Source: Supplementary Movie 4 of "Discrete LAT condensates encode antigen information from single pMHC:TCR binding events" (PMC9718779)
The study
The authors place living primary mouse CD4+ T cells carrying the AND T cell receptor (TCR) on a glass-supported lipid bilayer that stands in for an antigen-presenting cell. They image single peptide-MHC (pMHC) molecules binding TCR together with the membrane adapter protein LAT.

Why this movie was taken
It is a zoomed-in example of part of one cell's contact with the bilayer, seen by TIRF microscopy at 37 °C. Green is LAT-eGFP expressed by the T cell. Red is MHC loaded with the agonist peptide MCC labelled with Atto647; the bilayer also carries ICAM-1 for adhesion. The red exposure is long (500 ms), so pMHC bound to TCR appears as a defined spot while fast-diffusing free pMHC blurs into background. Single overlay panel; printed clock from 0 to 159 s, 80 frames, about 2 s apart. Scale bar 1 µm. A thin circle is drawn in at least the last frame; its meaning is not stated.

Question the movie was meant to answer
How does the LAT signal behave in space and time relative to bound pMHC, if it changes at all?

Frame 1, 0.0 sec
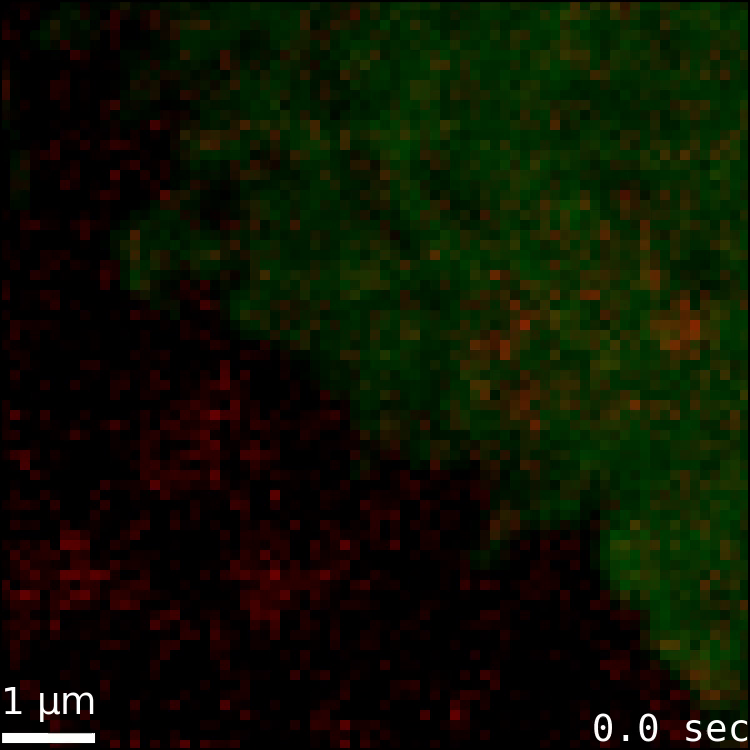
A CD4+ T cell is pressing its membrane against a bilayer that mimics an antigen-presenting cell, held there by its integrin LFA-1 binding ICAM-1. Its TCRs can capture agonist pMHC diffusing in the bilayer. From other work, Lck then phosphorylates the engaged receptor's ITAMs, ZAP-70 docks and is activated, and ZAP-70 phosphorylates tyrosines on LAT. Phosphorylated LAT recruits Grb2, SOS and PLCγ1, and multivalent crosslinking among these partners can gather LAT into a dense cluster that carries the signal toward calcium and Ras. The experiment asks whether individual binding events change LAT nearby, and with what delay, extent and duration.

At this moment the cell has already spread, and its irregular, lobed margin crosses the field. LAT is distributed throughout the contact, with mild unevenness and a brighter stretch along one part of the edge, probably from closer membrane apposition or local folding, but no discrete cluster stands out. The pMHC signal is mostly faint and diffuse. Similar hazy patches lie on bare bilayer, where no TCR can hold them, so they fit free, moving pMHC. A few stronger patches beneath the cell could include slowed or newly bound ligand, but one frame cannot establish binding. Locally, LAT appears to be in a largely unclustered baseline state.

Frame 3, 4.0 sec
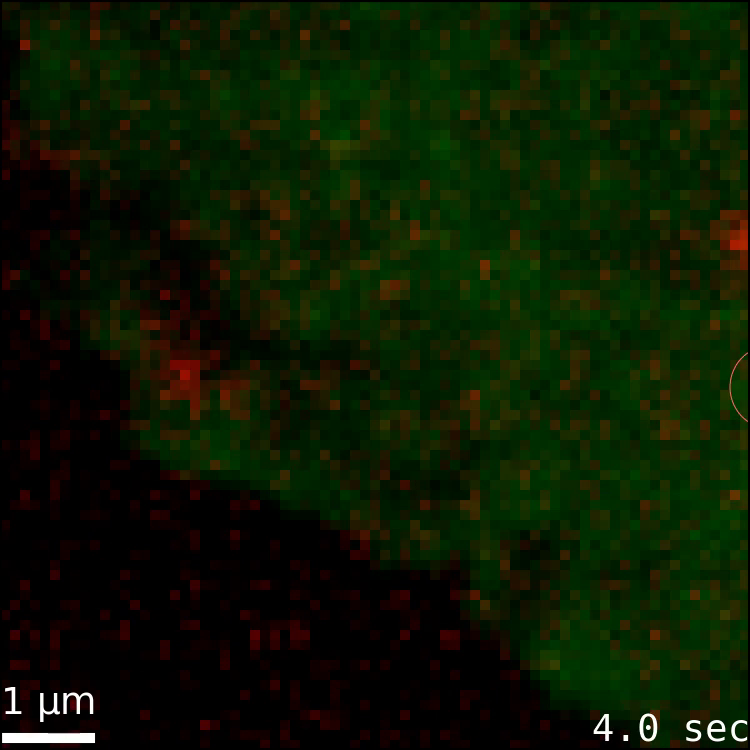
The T cell is still extending its contact, so my earlier statement that it had already spread was too strong. Its margin moves about 1 to 1.5 µm over bare bilayer in 4 s, filling in the notches between lobes. This is probably an actin-driven lamellipodium anchored by LFA-1, though membrane settling into the thin TIRF layer could add to the apparent speed. LAT is dim just behind the new front, suggesting that the membrane there is arched away from the bilayer. The advance exposes new TCRs to pMHC.

The hazy pMHC patches on bare bilayer are gone within 2 s, as expected for free ligand, and the earlier patches under the cell do not persist in place, which argues against stable binding. A more compact pMHC signal now lies under the newly covered margin, and another deeper in the contact. Either could be a new TCR capture, but each needs to persist. LAT shows no discrete cluster at either site.

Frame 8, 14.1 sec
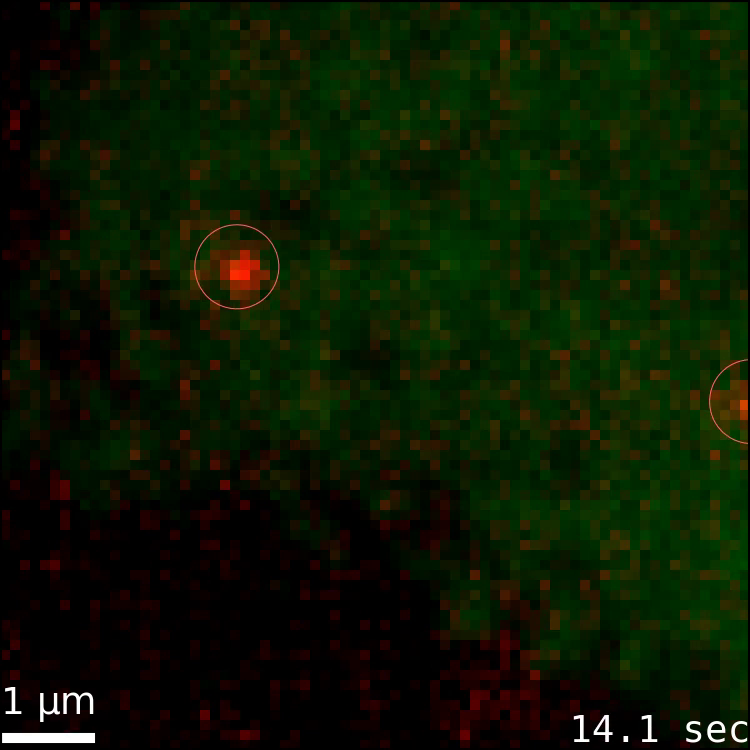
A TCR has probably captured an agonist pMHC near the inner edge of the ruffling margin. A sharp pMHC spot, absent at 10.1 s, appears by 12.1 s and is still there at 14.1 s, having moved no more than about 0.2 µm. Free ligand would blur or vanish, as the two compact candidates from 4 s did, so those were not stable captures. The circles apparently mark tracked bound pMHC, and a second one, at the far side of the field, now contains a partly visible spot.

The newly extended front did not hold. By 8 s LAT had faded behind it in a broad pocket as the membrane probably lifted, and by 14 s part of that pocket had refilled. Ligand was captured beside this pocket, perhaps as membrane came back within TCR reach.

LAT shows no clear enrichment at the spot 2–4 s after capture. Known proofreading and LAT phosphorylation steps could account for such a lag.

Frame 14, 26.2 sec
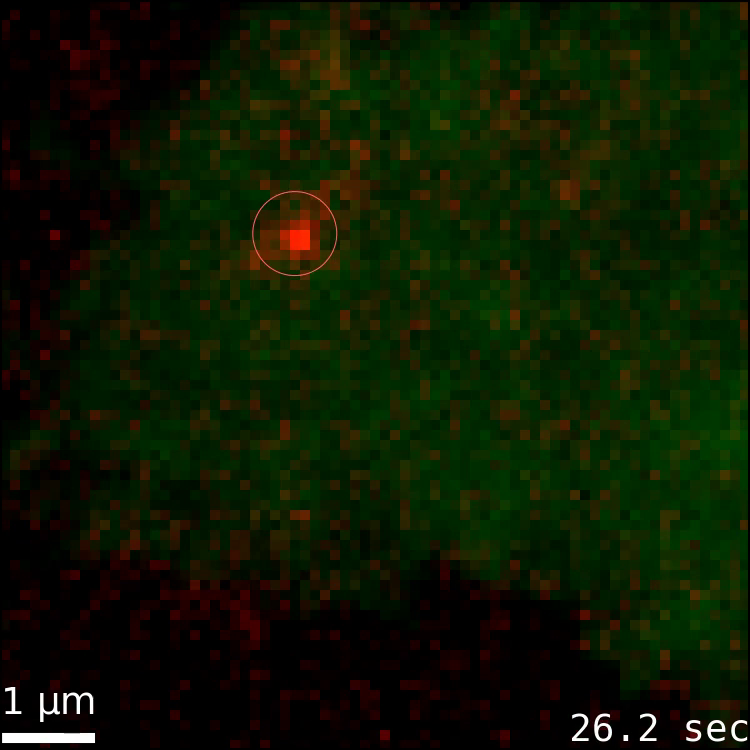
The captured pMHC is still bound at least 14 s after it appeared, so the likely capture at 12 s now looks secure. The complex is also travelling: the spot has drifted steadily about 0.7 µm (roughly 0.06 µm/s), away from the nearest cell edge and deeper into the contact. That speed and direction suit a TCR coupled to retrograde actin flow, which in other T cell work carries engaged receptors inward, though whole-cell movement could contribute. Other pMHC patches under the cell each lasted only one frame, as expected for passing ligand or very brief encounters. The second tracked ligand moved out of view, so its fate is unknown.

The T cell meanwhile reshapes its contact, pulling back on the flank nearest the bound ligand while pushing forward on an adjacent one and refilling the lifted pocket.

LAT remains spread around the complex with no discrete cluster, although the bright pMHC could mask a small rise directly on it. If this receptor is signalling, its LAT response has not yet become visible.

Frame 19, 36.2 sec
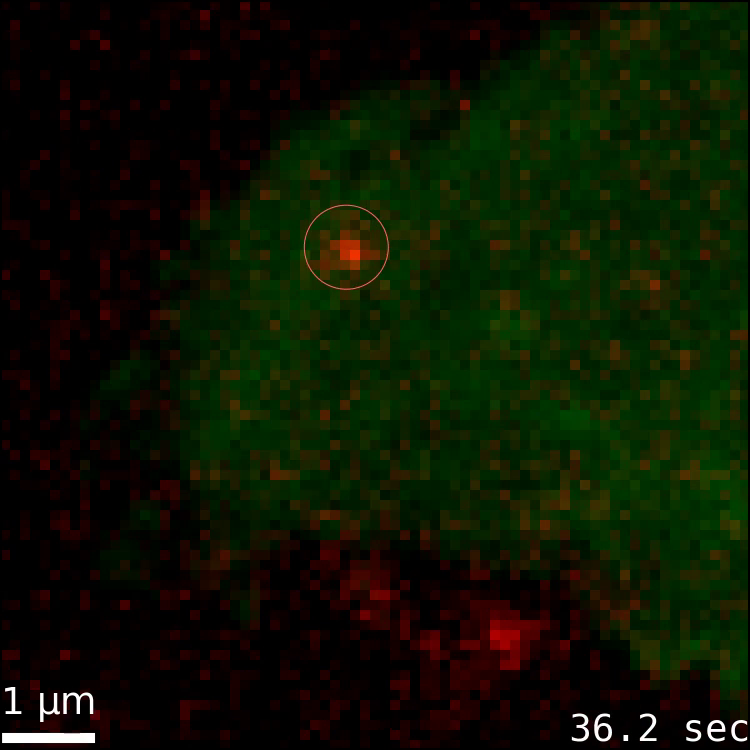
The T cell is now pulling its contact back on the flank nearest the bound ligand. The margin retreats unevenly, by roughly 1 to 2 µm in 10 s, and leaves faint LAT-bearing membrane scraps that are probably retraction fibres or folds still adhering. The TCR-bound pMHC has lasted at least 24 s and moves another 0.6 µm or so inward at an unchanged 0.06 µm/s. Because the margin retreats at least as fast, the complex is no longer getting deeper relative to the edge, so whole-contact movement becomes a more serious alternative to retrograde actin flow. Other pMHC patches, including one at the margin at 32 s, again disappear within a frame, as free ligand would.

LAT still forms no discrete cluster at or beside the receptor. Brighter LAT lies broadly toward the far, lower flank, so membrane apposition fits better than local signalling. A different kind of circle, possibly a LAT track, briefly touched the far side from 28 s, but its target lay out of view. If this binding triggers LAT, the delay exceeds 24 s.

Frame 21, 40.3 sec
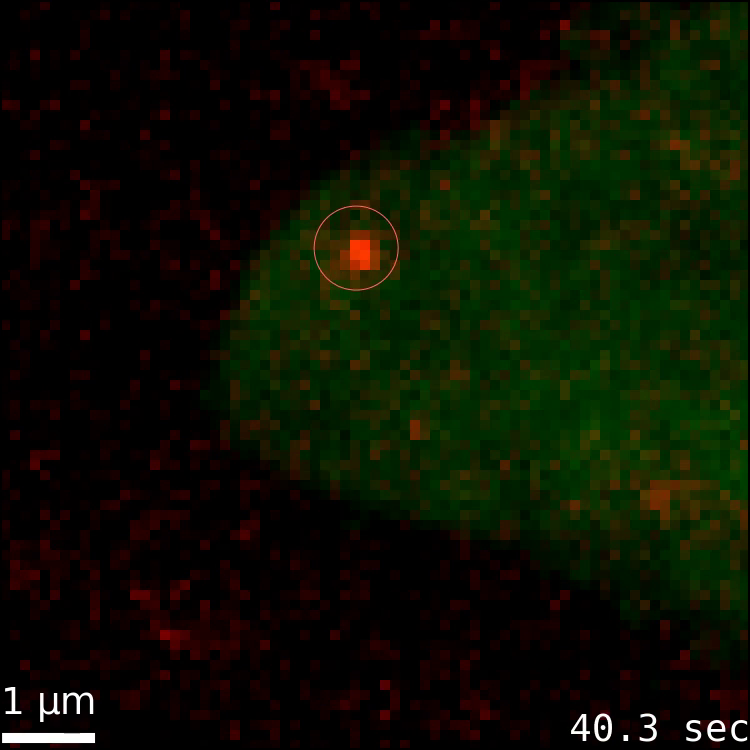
The T cell's retraction now outpaces its engaged receptor. The contact withdraws from several sides by roughly 0.5 to 1 µm in 4 s, and the faint scraps left outside it are gone by 40 s, so the last adhesions there have probably released or lifted beyond TIRF reach. The tracked pMHC moves only about 0.1 µm, near half its earlier speed, so the margin closes to within about 1 µm of it. That mismatch weakens my suggestion that the whole contact was carrying the complex. More likely, the outer membrane is peeling back while the receptor stays weakly coupled to slower actin flow or is restrained locally.

The pMHC has now been held for at least 28 s, and its sharp spot fits slower motion with less blur. Other patches beneath the cell and on bare bilayer still fail to persist in place. LAT remains diffuse, with no distinct cluster at or beside this receptor, so any visible response would lag binding by more than 28 s.

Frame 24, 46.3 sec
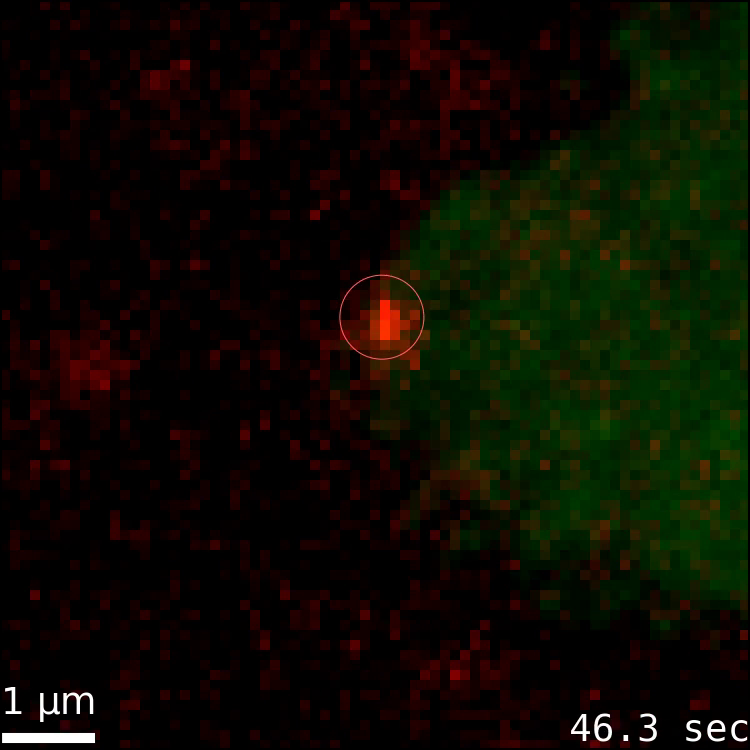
The T cell's retreating edge has caught up with its engaged receptor and now appears to drag it along. The nearby margin withdraws about 1.7 µm in 6 s, reaching the complex by 44 s. The bound pMHC moves little at first, then jumps roughly 0.6 µm in the last 2 s, about 0.3 µm/s. That matches the margin's speed and is well above the earlier 0.06 µm/s. Whatever held the receptor back has therefore probably given way, and membrane tension or the collapsing cortex is pulling it.

The bond survives this, now at least 34 s old. Since free ligand would blur out, the spot's persistence where LAT is faint implies that a thin rim of membrane still holds it, perhaps peeling upward, which would load the TCR–pMHC bond.

LAT dims around the complex as membrane withdraws or lifts, and no cluster forms. With so little LAT-bearing membrane close by, a response here might be hard to build or to see.

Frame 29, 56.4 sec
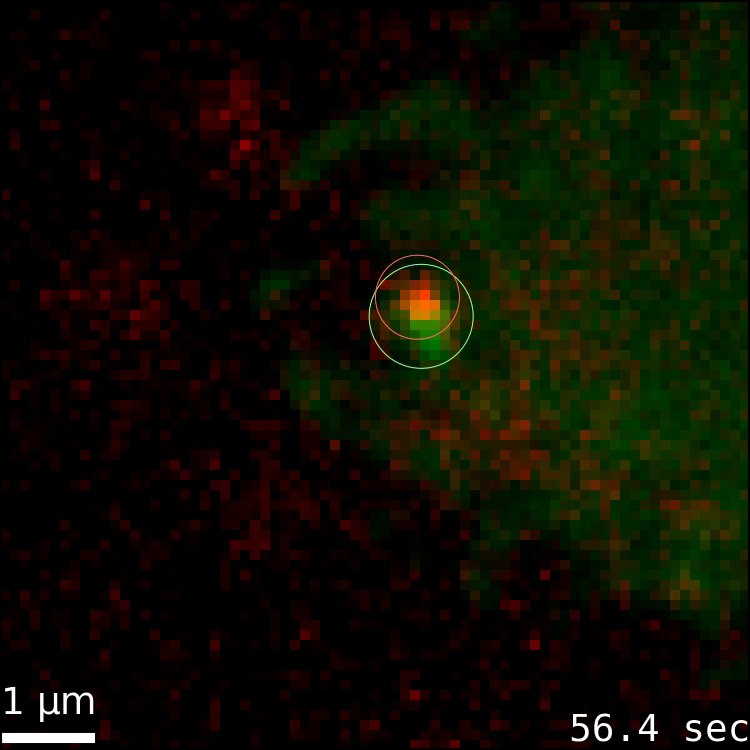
The T cell has now built a discrete LAT cluster at its engaged receptor, the first visible response to this binding. LAT signal begins to rise over the pMHC at about 48 s, roughly 36 s after capture, is clear by 52–54 s, and grows abruptly to about 0.4 µm² by 56 s. It then outshines the surrounding contact and extends about 0.4 µm beyond the pMHC. That offset argues against pMHC signal leaking into the LAT channel, though motion between exposures could add to it. The most likely cause is phosphorylated LAT being crosslinked by Grb2, SOS and PLCγ1; other work on single activated TCRs also reports abrupt LAT condensation after a delay averaging tens of seconds (PMC13643308). A local pinch of membrane toward the bilayer could also brighten LAT, but this receptor showed no such signal during its first 34 s. My suggestion that sparse LAT here might prevent a response was wrong.

The margin keeps retreating until about 52 s, so the cluster starts while the edge is still pulling the complex inward, then pushes out again as thin arcs and patches around a poorly apposed pocket. The receptor slows as dragging ends. Whether the LAT cluster prompted this re-extension cannot be told, since the edge was already ruffling.

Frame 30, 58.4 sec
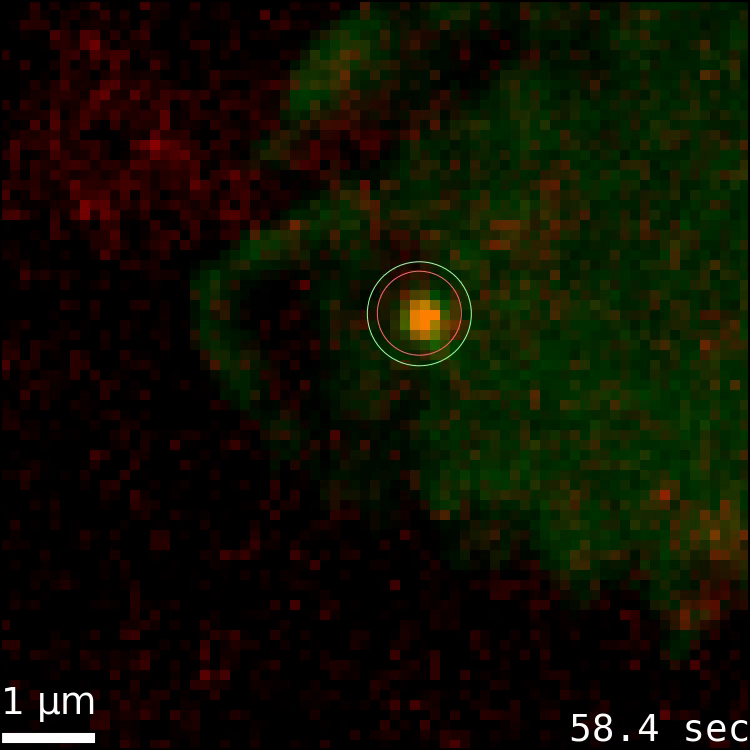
The T cell's LAT cluster now sits squarely on the engaged receptor, about 10 s after it began to form, and the pMHC has stayed bound for at least 46 s. The pMHC has moved about 0.2 µm toward where the LAT signal extended at 56 s, while the LAT position hardly changed. The earlier 0.4 µm offset was therefore probably motion between exposures or a brief separation, and is weak evidence against channel leakage. The better evidence is that this same ligand stayed bright for over 30 s without any LAT spot. The compact cluster fits LAT being held close to the signalling TCR.

Meanwhile, the cell keeps re-extending. Its thin rim advances roughly 0.7 µm in 2 s, joining separate patches into a continuous arc around a poorly apposed pocket, as LAT-bearing membrane partly refills beside the receptor. This is probably renewed actin protrusion, arched behind its leading edge. LAT shows no comparable spot along this rim, so membrane contact alone does not readily explain the cluster.

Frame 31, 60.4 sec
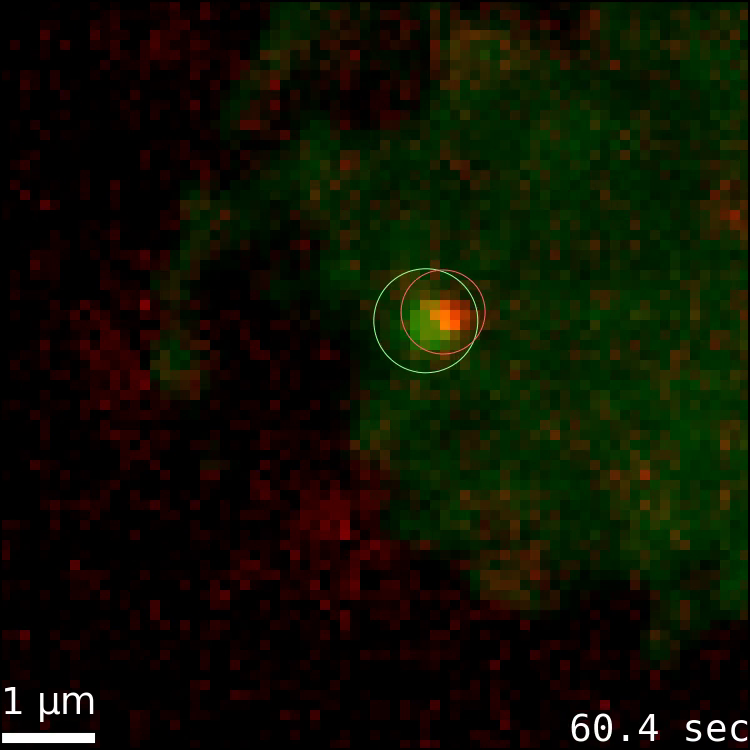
The T cell's LAT cluster is probably not rigidly fixed to the receptor that set it off. The bound pMHC, now held for at least 48 s, moves about 0.3 µm deeper into the contact in 2 s, while LAT shifts only about 0.1 µm, leaving most of the LAT on the side nearer the edge. This second separation, about 0.2 µm, strengthens the case against channel leakage that I played down at 58 s, although a brief jump between exposures could still contribute. A LAT assembly crosslinked by its own partners could trail the TCR like this, with the two coupled only loosely to each other or to actin.

The cell's thin rim pushes outward another 0.4 µm or so, but its lower arm drops out of view, opening the pocket to bare bilayer; that stretch probably lifted. LAT-bearing membrane refills beside and above the receptor at ordinary brightness, so close contact alone still produces no comparable cluster.

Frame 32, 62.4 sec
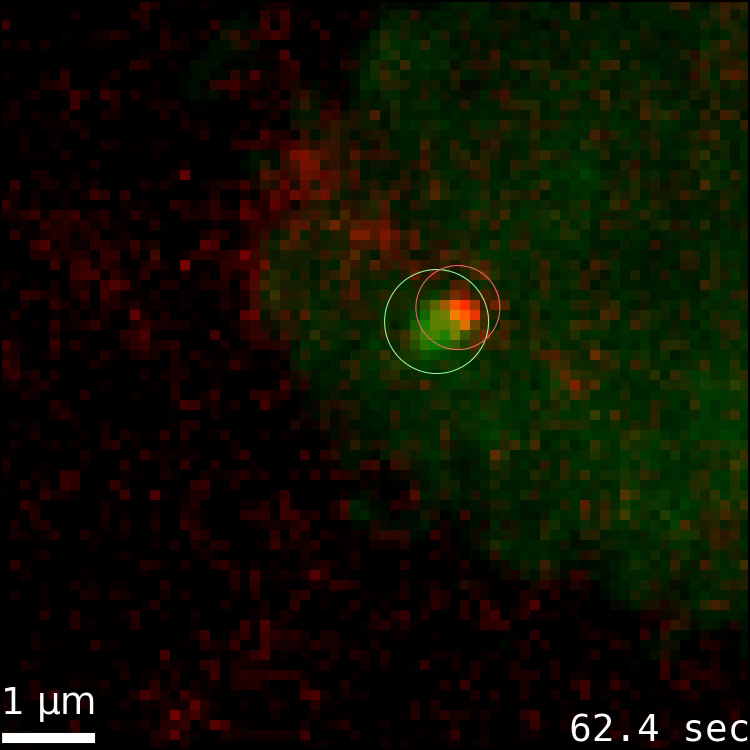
The T cell's LAT cluster is now trailing its receptor rather than sitting on it. Bound pMHC, held for at least 50 s, moves about 0.15 µm deeper into the contact, and the LAT cluster follows by about 0.1 µm, still bright some 14 s after it began. LAT stays on the edge-facing side, offset by roughly 0.3 µm. Because the offset persists in the same direction as at 60 s, channel leakage and a single jump between exposures both become less likely. Both speeds are close to the receptor's early inward drift, so slow actin flow may carry both, with LAT only loosely coupled to the TCR.

The cell's thin outer rim did not last: it disappears, probably retracting or lifting, while LAT-bearing membrane fills the pocket behind it and forms a continuous margin nearly 2 µm from the receptor. This newly apposed membrane shows no comparable LAT spot. Hazy pMHC patches near the new margin are probably free ligand.

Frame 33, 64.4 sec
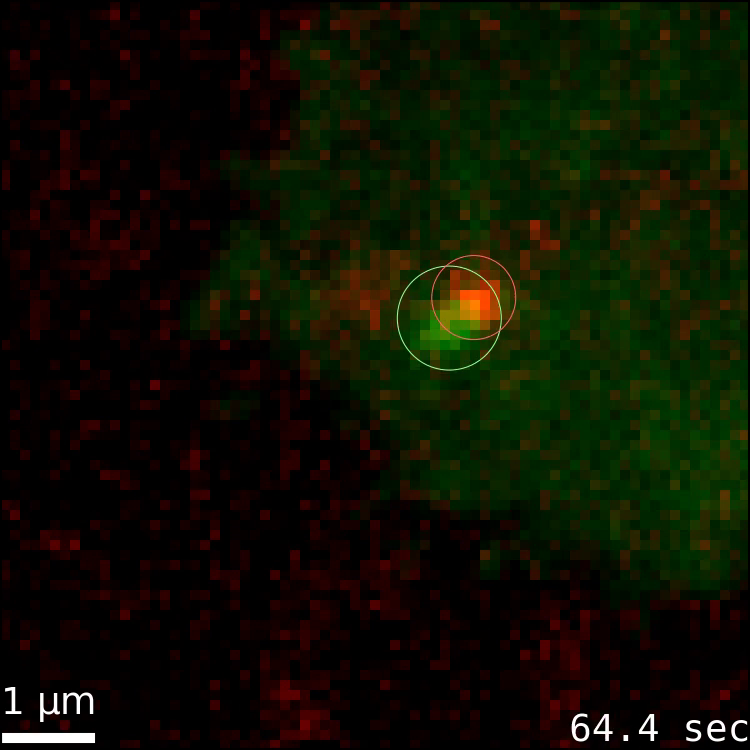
The T cell's LAT cluster keeps following its engaged receptor as a separate, trailing body. Bound pMHC, held for at least 52 s, moves another 0.2 µm or so deeper into the contact, and LAT moves roughly 0.15 µm the same way, still bright about 16 s after it began. The gap of about 0.3 µm has now lasted three frames. That fits a LAT assembly held together by its own crosslinks and carried by the same slow actin flow, rather than LAT packed directly around the TCR. Whether this receptor still feeds the cluster cannot be told from its position alone.

The cell is remodelling around them, pushing a thin lobe and its upper flank outward by about 0.7 µm while the lower flank retreats by about 0.5 µm. The new lobe again carries no LAT spot. The hazy pMHC at the margin has gone, and another diffuse patch lies between margin and receptor, probably mobile ligand, although brief binding is possible.

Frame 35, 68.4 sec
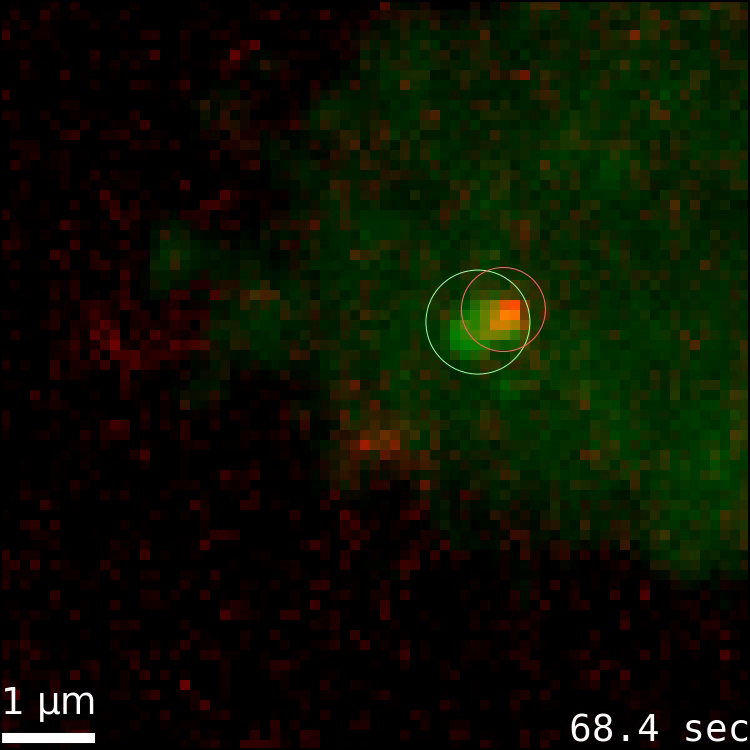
The T cell's engaged receptor and its trailing LAT cluster now move almost as a pair. Between 64 and 66 s, both shift by only 0.1 µm or less. Over the next 2 s, the bound pMHC moves about 0.3 µm deeper into the contact and LAT about 0.2 µm, with their gap still near 0.3 µm. The shared pause and step suggest that the two are linked, or are carried by the same intermittently moving patch of actin cortex. The TCR has now held its ligand for at least 56 s, and LAT remains bright about 20 s after its rise began.

The pMHC spot dims at 66 s and partly recovers while LAT stays bright, further evidence against channel leakage. The recovery argues against unbinding, so dye fluctuation is more likely.

Around them, the upper flank withdraws by up to about 1 µm while a thin, patchy lobe extends nearest the receptor. Neither region forms a LAT spot. Hazy pMHC at the upper tip and then the lower margin fails to persist in place, probably mobile ligand.

